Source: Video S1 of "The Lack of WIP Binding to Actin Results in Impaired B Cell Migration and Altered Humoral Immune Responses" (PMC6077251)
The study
WIP (WASp-interacting protein) binds and stabilises the cytoskeletal regulator WASp, and also binds actin. The authors use mice whose WIP lacks its actin-binding domain (WIPΔABD) to test what WIP binding to actin does in B cells, including signalling, migration and antibody responses.

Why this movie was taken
It is part of the single-particle tracking of CD19, a B cell receptor co-receptor on the cell surface. Primary mouse B cells were incubated with limited amounts of fluorescently labelled anti-CD19 Fab fragments, so that single particles can be followed, and settled on non-stimulatory coverslips (coated with anti-MHC class II). Left panel: wild type (WT). Right panel: WIPΔABD (labelled WIPdABD). Grey-white spots are labelled CD19 particles imaged by TIRF microscopy; coloured lines are their 2D tracks, colour-coded. Images about every 50 ms, played at 20 frames/s; printed clock 0 to 7.696 s. Scale bar 2 µm.

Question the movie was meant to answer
How do CD19 particles move on the surface of resting B cells, with and without the actin-binding domain of WIP?

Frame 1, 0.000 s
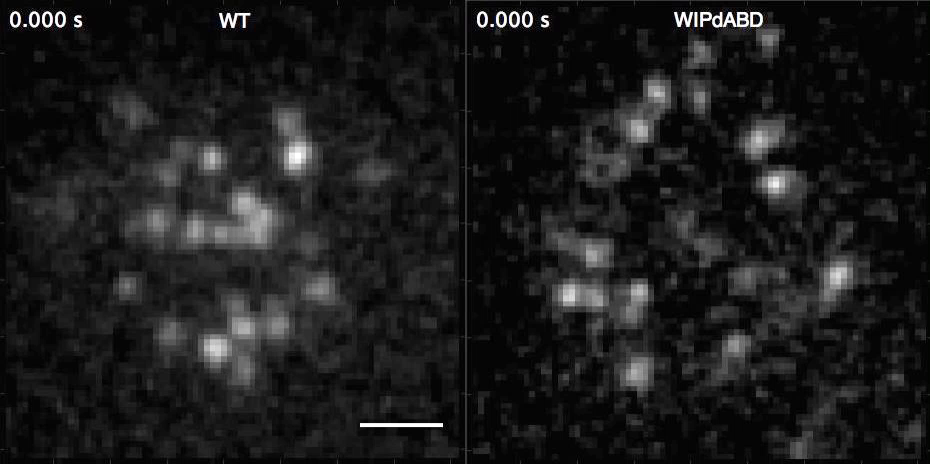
Each panel looks up at the underside of one resting B cell, where CD19 sits in the plasma membrane just above the cortical actin meshwork. CD19 recruits PI3K and Vav to amplify B cell receptor signalling. In other studies of resting B cells, the tetraspanin CD81 holds much of the CD19 fairly still [PMC7228769], while cortical actin corrals more mobile receptors such as IgM; disrupting actin alone changed CD19 mobility little [PMC6333714]. WIP protects WASp, which drives Arp2/3-dependent branching of actin, and WIP also binds filaments itself. Removing its actin-binding domain could weaken or reorganise the cortex, but freer CD19 is not a foregone result. Anti-MHC class II tethers the cells without engaging the antigen receptor, and monovalent Fab should label CD19 without crosslinking it.

At time zero both cells display roughly twenty discrete CD19 particles, scattered over a contact several micrometres wide with no central cluster of the kind antigen would gather. Some particles in the WT cell lie so close that their diffraction-limited images merge. Brightness varies, probably because dye number, membrane height in the evanescent field or the number of CD19 molecules per spot differs. The wider scatter in the WIPΔABD cell may reflect only that cell's contact area. No tracks exist yet, so this frame gives positions but says nothing about mobility.

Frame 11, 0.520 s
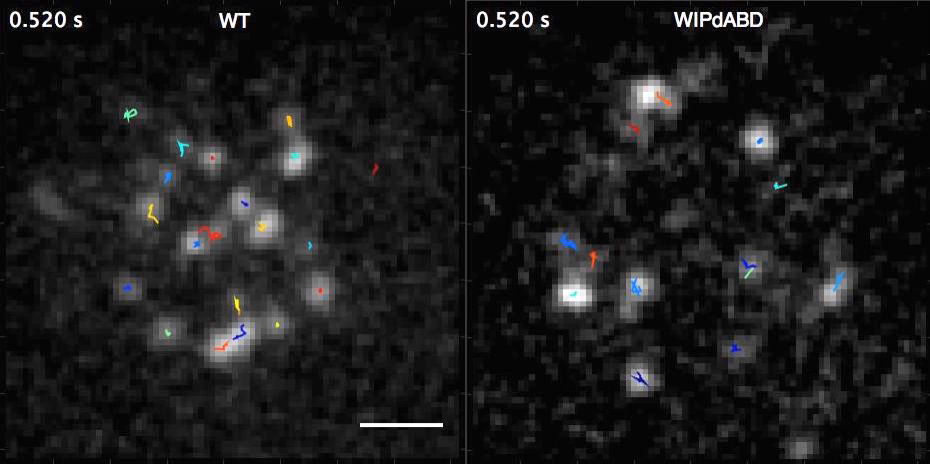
In both cells CD19 is mostly held in place while a minority of particles wander locally. After half a second, many tracks in the WT cell are still dots or tight knots about 0.1 µm across or less, close to what localisation error alone could produce. A few others, including one in the crowded centre, have explored roughly 0.4–0.5 µm. The WIPΔABD cell shows the same mix: its bright particles barely shift, while others make back-and-forth excursions of a few tenths of a micrometre. Such reversals suit slow or confined diffusion better than directed transport. CD81 or the cortex probably provides the restraint, but these tracks cannot separate the two.

Some labelled particles fade, including two in the WIPΔABD cell, probably through photobleaching or loss from the evanescent field. Their drawn tracks remain, so a line without a spot is not a stationary receptor. No clear difference between genotypes has emerged, and the tracks are too short and few to exclude one.

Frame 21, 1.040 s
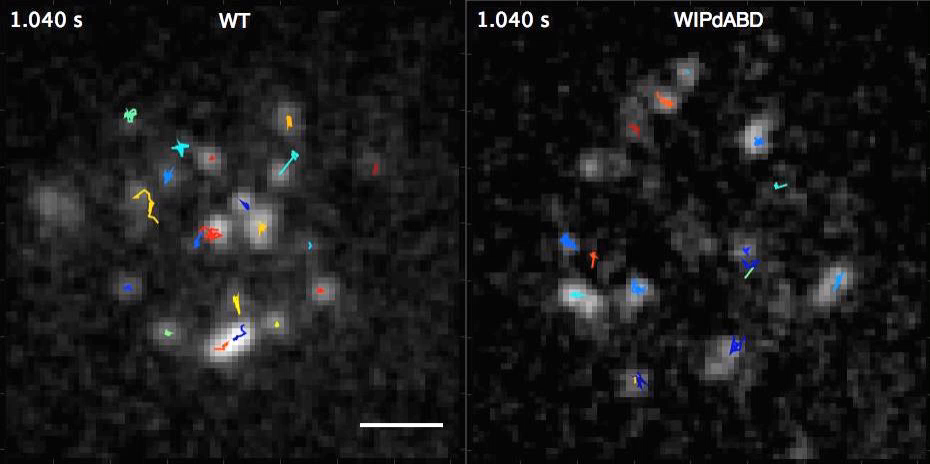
CD19 stays mostly confined over this half second, though a few WT particles now travel further. Several WT particles still sit on unresolved dots, and the central wanderer recrosses the same patch of about 0.5 µm, filling in its tangle as expected for a confined particle. Another follows a bent path to roughly 0.8 µm net. Near the upper edge, a knot that had held still suddenly extends about 0.5 µm within 0.1 s. Light fades at the old site as it rises at the new one, so CD19 may have escaped a local restraint there, although the tracker could instead have linked a fading particle to a new neighbour.

In the WIPΔABD cell, CD19 mostly thickens existing knots, with modest spreading in a lower particle. The very bright spot near the upper edge at 0.52 s is gone one frame later and never received a track. Such a flash is too brief for a settled particle bleaching; a mobile CD19 pausing there, a blink or loose Fab would explain it. Another spot dims while signal appears beside it, possibly two particles separating. Some faded WT spots brighten again in place, so blinking or membrane height changes probably add to bleaching. Nothing yet suggests freer CD19 without WIP's actin-binding domain.

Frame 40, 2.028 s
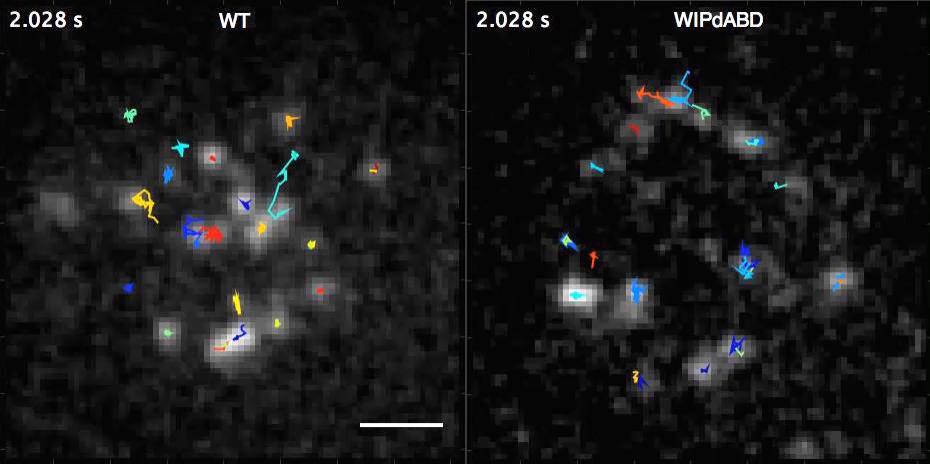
CD19 stays mostly confined in both cells, but individual particles now alternate between pausing and moving. In the WT cell, the particle that seemed to break free near the upper edge lingers for about 0.7 s, then covers roughly 0.8 µm toward the crowded centre within about 0.2 s and turns back. Fluorescence follows this second run, making a real temporary escape more plausible, although close neighbours still allow a linking error. The particle on the bent path loops back on itself, arguing against directed transport.

In the WIPΔABD cell, two tracks at the upper edge shift by 0.6–0.7 µm and cross. Light at the first particle's old site persists while a second site 0.6 µm away flares up, so the tracks may have swapped particles and that CD19 may hardly have moved; the brightest particle hardly moves either. Near the right of centre, successive tracks re-explore one small patch, as expected if a blinking particle stays confined there. A signal beside the brightest particle separates by about 1 µm and fades without acquiring a track, so tracking may undercount mobile CD19. Pausing and moving in both cells gives no clear genotype effect.

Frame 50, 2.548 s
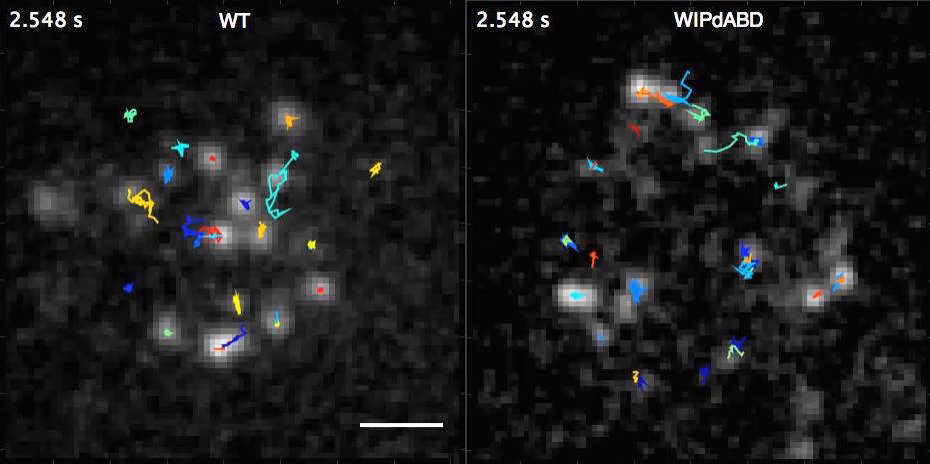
CD19 still shows two kinds of behaviour, and the longest excursion of this interval is in the WIPΔABD cell. Near its upper edge, a particle leaves a neighbour that barely moves and travels roughly 1.2 µm in about 0.5 s, with fluorescence following the track most of the way. Two CD19 particles that started so close together probably differ in local restraint, such as CD81 association or trapping by the cortex. The fairly straight path does not require a motor, because free diffusion can produce one by chance.

In the WT cell, the particle that ran toward the crowded centre heads back toward its origin, covering most of that distance in the last 0.15 s or so. Such a return fits back-and-forth diffusion in an elongated area, perhaps a gap between cortical barriers. In a lower WT pair whose images already overlapped, light at one end drops within a single frame at about 2.18 s, and that particle's track then slides onto its neighbour. The CD19 there may have joined the neighbour's site, or simply bleached and left the tracker following the survivor; neither shows binding. One long WIPΔABD run cannot establish greater mobility without WIP's actin-binding domain.

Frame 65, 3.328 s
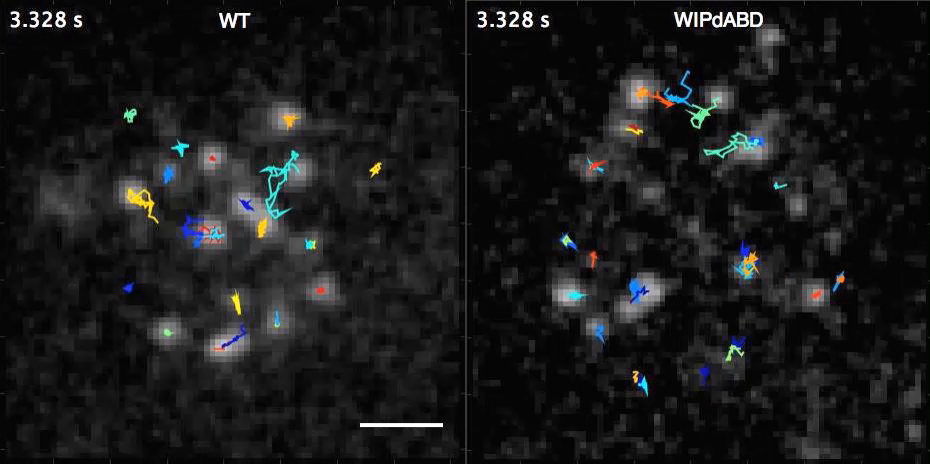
The CD19 particle that made the long run in the WIPΔABD cell now comes back, so its excursion looks like wandering rather than transport or lasting escape. It lingers at the far end until about 2.8 s, then recrosses the roughly 1.2 µm within about 0.35 s, rejoining its nearly static neighbour. The WT shuttling particle finishes the return it had begun: it hovers for about 0.4 s, crosses the last half micrometre or so at about 3.0–3.1 s, then explores a few tenths of a micrometre around its outer end. Back-and-forth movement over elongated areas therefore occurs in both cells. Gaps in the cortex could guide it, but in other work disrupting actin changed CD19 mobility little [PMC6333714], and one round trip each could be chance diffusion.

Another WIPΔABD particle, near the upper edge, leaves its knot late in the interval and moves about 0.5 µm, followed by its fluorescence. One bright particle opposite disappears from one frame to the next, as bleaching or detachment of Fab would explain. Elsewhere new tracks begin on old patches, consistent with blinking. Most WT particles stay put, and still no clear genotype effect emerges.

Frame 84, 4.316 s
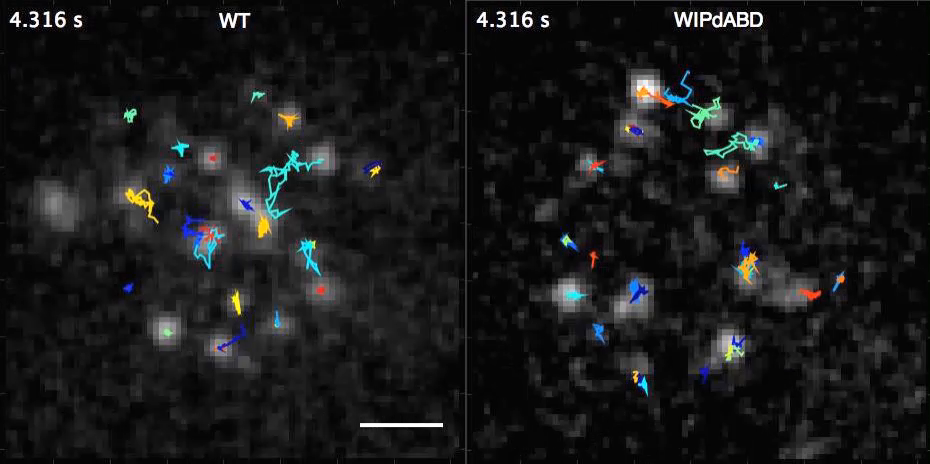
In the WT cell, several CD19 particles now leave the patches that held them, so local restraint looks temporary there. The shuttling particle near the upper edge stays at its outer end for most of the interval, then moves about 0.6 µm away from its old route, and fluorescence follows. This weakens my guess of a fixed corridor: it may have crossed a weak or remodelling barrier, or simply be diffusing slowly. A central particle loops out and back over roughly 0.7 µm. Another knot jumps a similar distance toward a bright neighbour, but its dim signal makes a linking error possible.

In the WIPΔABD cell, the long-run track stops growing, probably because its particle was lost from tracking. Near it, a newly tracked particle moves a few tenths of a micrometre, while the particle at the opposite side from the main lower-left group shifts slightly and the established knots mostly thicken. New tracks over old patches in both cells again suggest blinking. These WT excursions give no sign that WIP's actin binding simply immobilises CD19.

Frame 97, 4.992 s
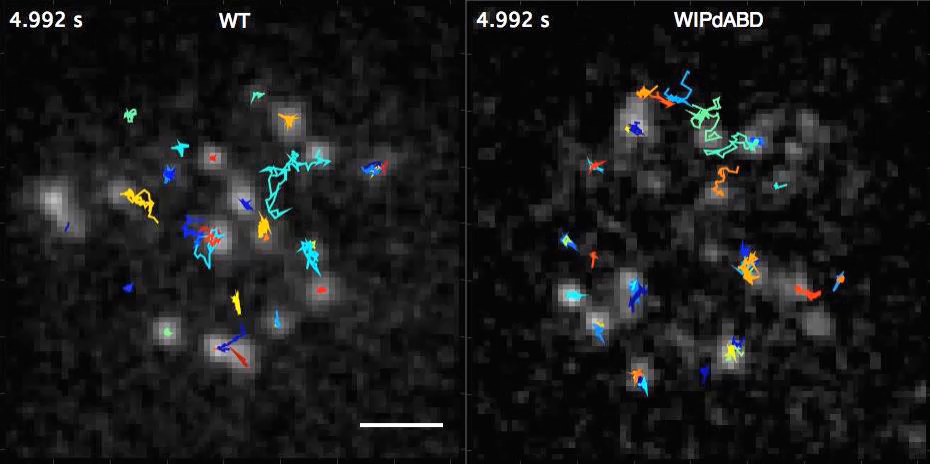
CD19 now shows its clearest shifts of this interval in the WIPΔABD cell, while most WT particles stay in their patches. Near the WIPΔABD cell's upper edge, a meandering particle moves about 0.6 µm in roughly 0.3 s, then lingers at its new site beside the old long-run route. A neighbour drifts about 0.5 µm inward, and fluorescence follows both, as expected if CD19 exchanges one local restraint for another. The bright upper particle vanishes within about 0.15 s, perhaps by bleaching; dim signal later appears near its neighbour, so movement with partial dye loss is also possible. Signal bridging two lower-left knots suggests another poorly tracked excursion.

In the WT cell, a new particle brightens about 0.7 µm from the lower knot at about 4.5 s, becomes the brightest there, and loses half its signal by 4.8 s. It may be CD19 arriving or coming closer to the coverslip, or a freshly bound Fab, followed by partial bleaching. Its track then jumps straight toward the knot as it dims, probably a linking error between overlapping images. The shuttling particle stays near its outer end, and a broad outlying signal resolves into two spots, probably neighbouring CD19 particles separating. This burst of movement does not establish a genotype effect.

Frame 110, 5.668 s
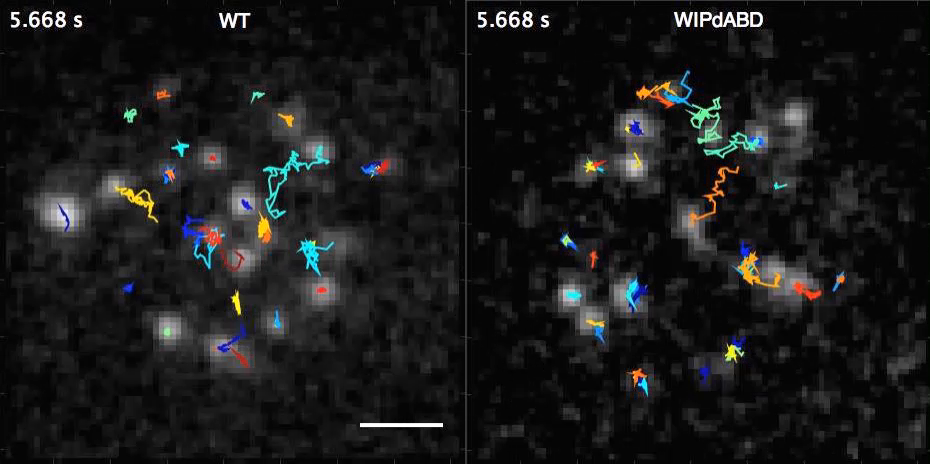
In the WIPΔABD cell, two CD19 particles now leave the patches that held them. The inward-drifting particle advances roughly 0.6 µm between about 5.2 and 5.46 s, fluorescence following, then lingers: another pause, run and pause. Right of centre, a particle leaves the small patch that successive tracks kept re-exploring and moves about 0.6 µm toward a neighbour until their signals overlap. That patch probably restrained CD19 only temporarily, although overlap makes identities less certain. Near the upper edge, one spot brightens, elongates and resolves into two about 0.9 µm apart, as expected if a mobile CD19 particle passed a static one. A bright spot flashing outside the contact may be loose Fab.

The WT cell also releases a particle: it moves about 0.6 µm from the crowded centre, then slows. The separated outlying pair looks like one image again, mainly because one member brightens while the other's site stays lit, so the two need not have rejoined. CD19 restraint looks reversible in both cells, still without a clear genotype effect.

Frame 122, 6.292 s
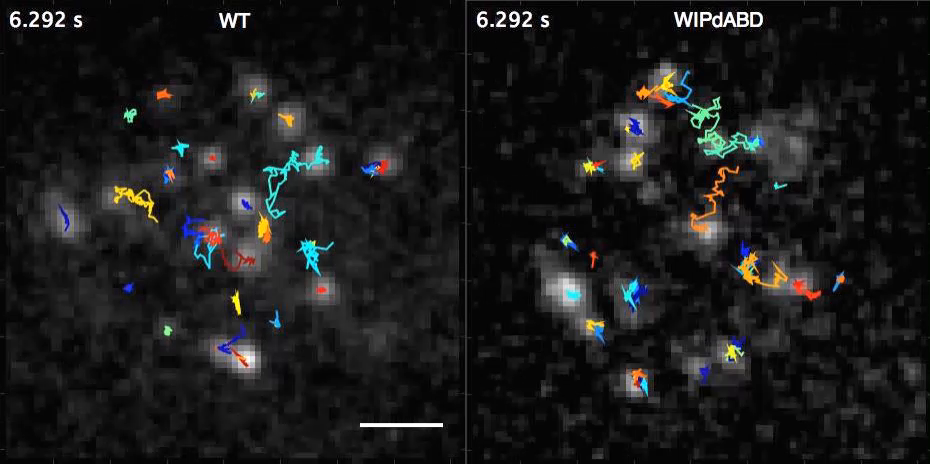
CD19 that has a track mostly pauses in this interval, but some of the liveliest CD19 carries no track. In the WIPΔABD cell, the inward-drifting particle stays near its new site, exploring only about 0.4 µm, so its runs are still separated by pauses. Near the upper right edge, signal alternates between a compact spot and smears about a micrometre long. A lower signal likewise sharpens, spreads and sharpens again in place, and an arc briefly bridges two restrained upper-left neighbours. CD19 diffusing fast enough to blur within one exposure would explain these smears, strengthening the suspicion that tracking undercounts mobile particles; out-of-focus Fab could contribute.

In the WT cell, an untracked spot beside the right-hand knot also sharpens and then disperses. The lower pair's brightness shifts about 0.6 µm from one site to the other, by movement or by alternate blinking. One static spot drops to a faint remnant from one frame to the next, probably bleached. The smears are clearer in the WIPΔABD cell, but one noisier recording cannot make that a genotype effect.

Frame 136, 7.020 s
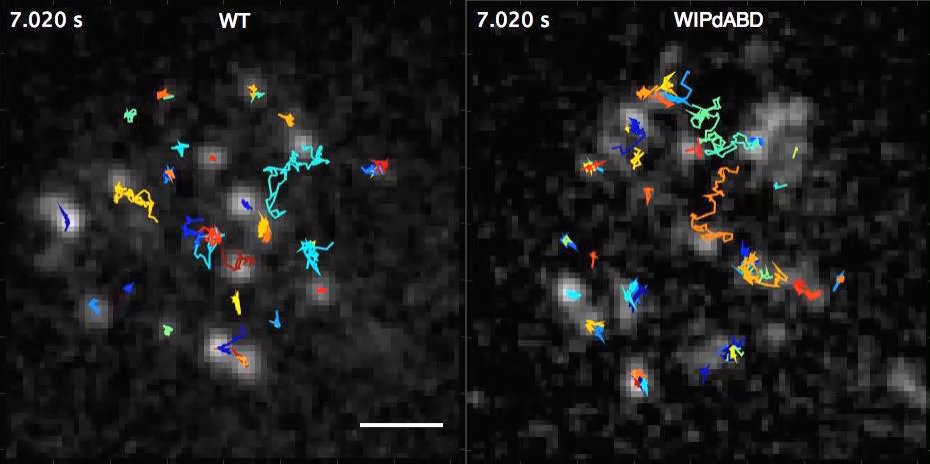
CD19 in the WIPΔABD cell makes another out-and-back trip. The inward-drifting particle leaves its pause site, moves roughly 0.6 µm toward the right-of-centre group by about 6.6 s, then mostly returns by 6.76 s and lingers there; fluorescence follows both legs. This reversal fits diffusion with weak local restraint better than transport, although the particle now rests about 1.8 µm from where its track began.

Of the two upper-left neighbours, one patch empties at about 6.55 s while light gathers against the other's knot, as if one CD19 particle moved up to the other. At about 6.86 s this extra light goes, and a dim, smeared signal appears beside the pair on the outer side, with the knot's track running about 0.7 µm outward after it. The knot itself stays lit, so the tracker probably followed the departing particle and left the restrained one behind. The diffuse signal at the upper right broadens and gains only a tiny track, so tracking still misses most of what happens there.

In the WT cell, CD19 is quieter. A new particle appears at the lower left and stays within about 0.3 µm, the right-hand knot's signal fades, and the lower pair trade brightness again. The difference is suggestive, but two cells cannot assign it to WIP.

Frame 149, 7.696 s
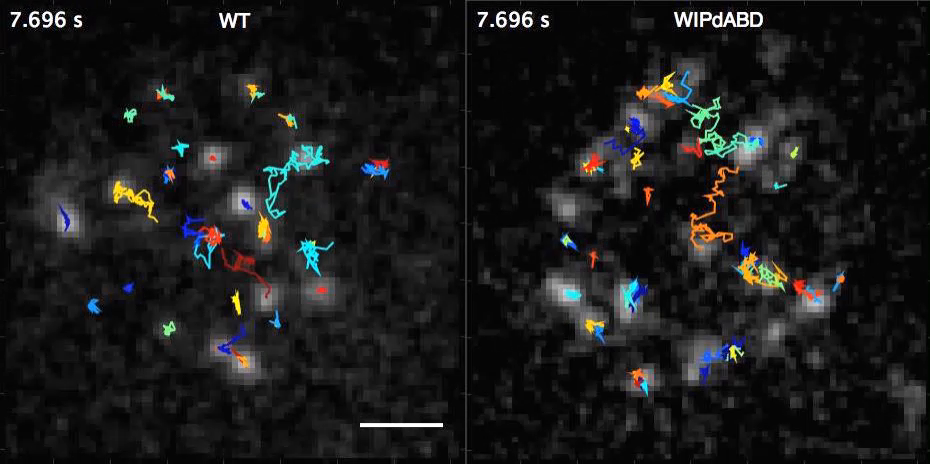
CD19 remains mostly restrained to the end in both cells, and the clearest run now belongs to the WT cell. The central particle that had slowed after leaving the crowded centre moves outward about 0.5 µm by 7.23 s, lingers, then drifts nearly as far again, fluorescence following. It ends about 1.6 µm from where its track began, without having returned. Intact WIP-actin binding therefore still permits pause-and-run behaviour. Signal returns at the right-hand knot before fading again, as blinking or membrane height changes would explain, and the new lower-left particle disappears at about 7.5 s, probably bleached.

In the WIPΔABD cell, the inward-drifting particle stays near its pause site. The upper-left knot remains lit while its track zigzags away over dim signal and then stops growing, which supports a linking error onto a mobile neighbour. A new track spans much of the gap between two lower knots, finally capturing movement there, while untracked spots still appear at the edges.

Reversible confinement, perhaps mainly through CD81, fits both cells; judging WIP's contribution needs diffusion measurements from many cells.

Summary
CD19 sits in the B cell plasma membrane above cortical actin. It amplifies antigen receptor signalling, so how freely it moves affects which receptors it can meet. In other studies CD81 holds much of the CD19 fairly still [PMC7228769], while actin corrals more mobile receptors and its disruption alone changes CD19 mobility little [PMC6333714]; the movie labels neither.

At 0 s about twenty CD19 particles lay scattered in each cell, without the central cluster antigen would gather. By 0.52 s most were confined to small patches and a minority wandered. One WT particle near the upper centre stayed in its patch to 7.696 s. Others paused and ran 0.5–1.2 µm. A WIPΔABD long run went out by 2.55 s and was back by about 3.2 s, and a WT shuttler went in and returned between 1.8 and 3.1 s. Two others kept most of the ground they gained: a WIPΔABD inward drifter (3.7–7.7 s, about 1.9 µm net) and a WT particle leaving the crowded centre (5.0–7.7 s, about 1.6 µm net). Pauses and reversals suit diffusion with temporary restraint better than directed transport. Fading and reappearing spots probably reflect bleaching and blinking.

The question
The movie answers this partly. It shows that CD19 on resting B cells is mostly restrained, with intermittent excursions, in both genotypes. Compact knots persist in both panels at 2.028, 4.316 and 7.696 s. The long tracks at 5.668 and 7.696 s show mobile particles in each cell.

The effect of losing WIP's actin-binding domain is not resolved. The WIPΔABD cell gave the longest single run and more smeared, untracked signal, but the WT cell made comparable excursions. With one cell per genotype, a noisier WIPΔABD recording, broken tracks and crowded particles, neither faster nor slower CD19 can be claimed. Diffusion coefficients from many cells are needed.

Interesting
1. Individual CD19 particles switch between pausing and running, as in the WIPΔABD inward drifter. CD19 may bind and leave CD81 complexes or, less probably given the actin-disruption work, cross cortical barriers. I am fairly confident of the switching, but not of its cause. Hidden Markov analysis of longer tracks, with CD81 loss or latrunculin, would test this.

2. Closely neighbouring CD19 particles behave differently: the WIPΔABD long runner left a nearly static neighbour at about 2.0–2.5 s, then returned. Restraint may therefore be set by each particle's partners more than by location, though local barriers remain possible. Confidence is moderate, from few examples. Two-colour tracking of CD19 with CD81 or cortical actin would help.

3. Smears and untracked spots, clearest in the WIPΔABD cell at about 5.7–7.0 s, suggest a fast CD19 population that tracking misses. Where such particles pass a static one, as at the upper left at about 6.9 s, tracks can jump between them. Confidence is low, because loose Fab or membrane height changes could look similar. Shorter exposures, sparser labelling and a non-binding Fab control would test this.

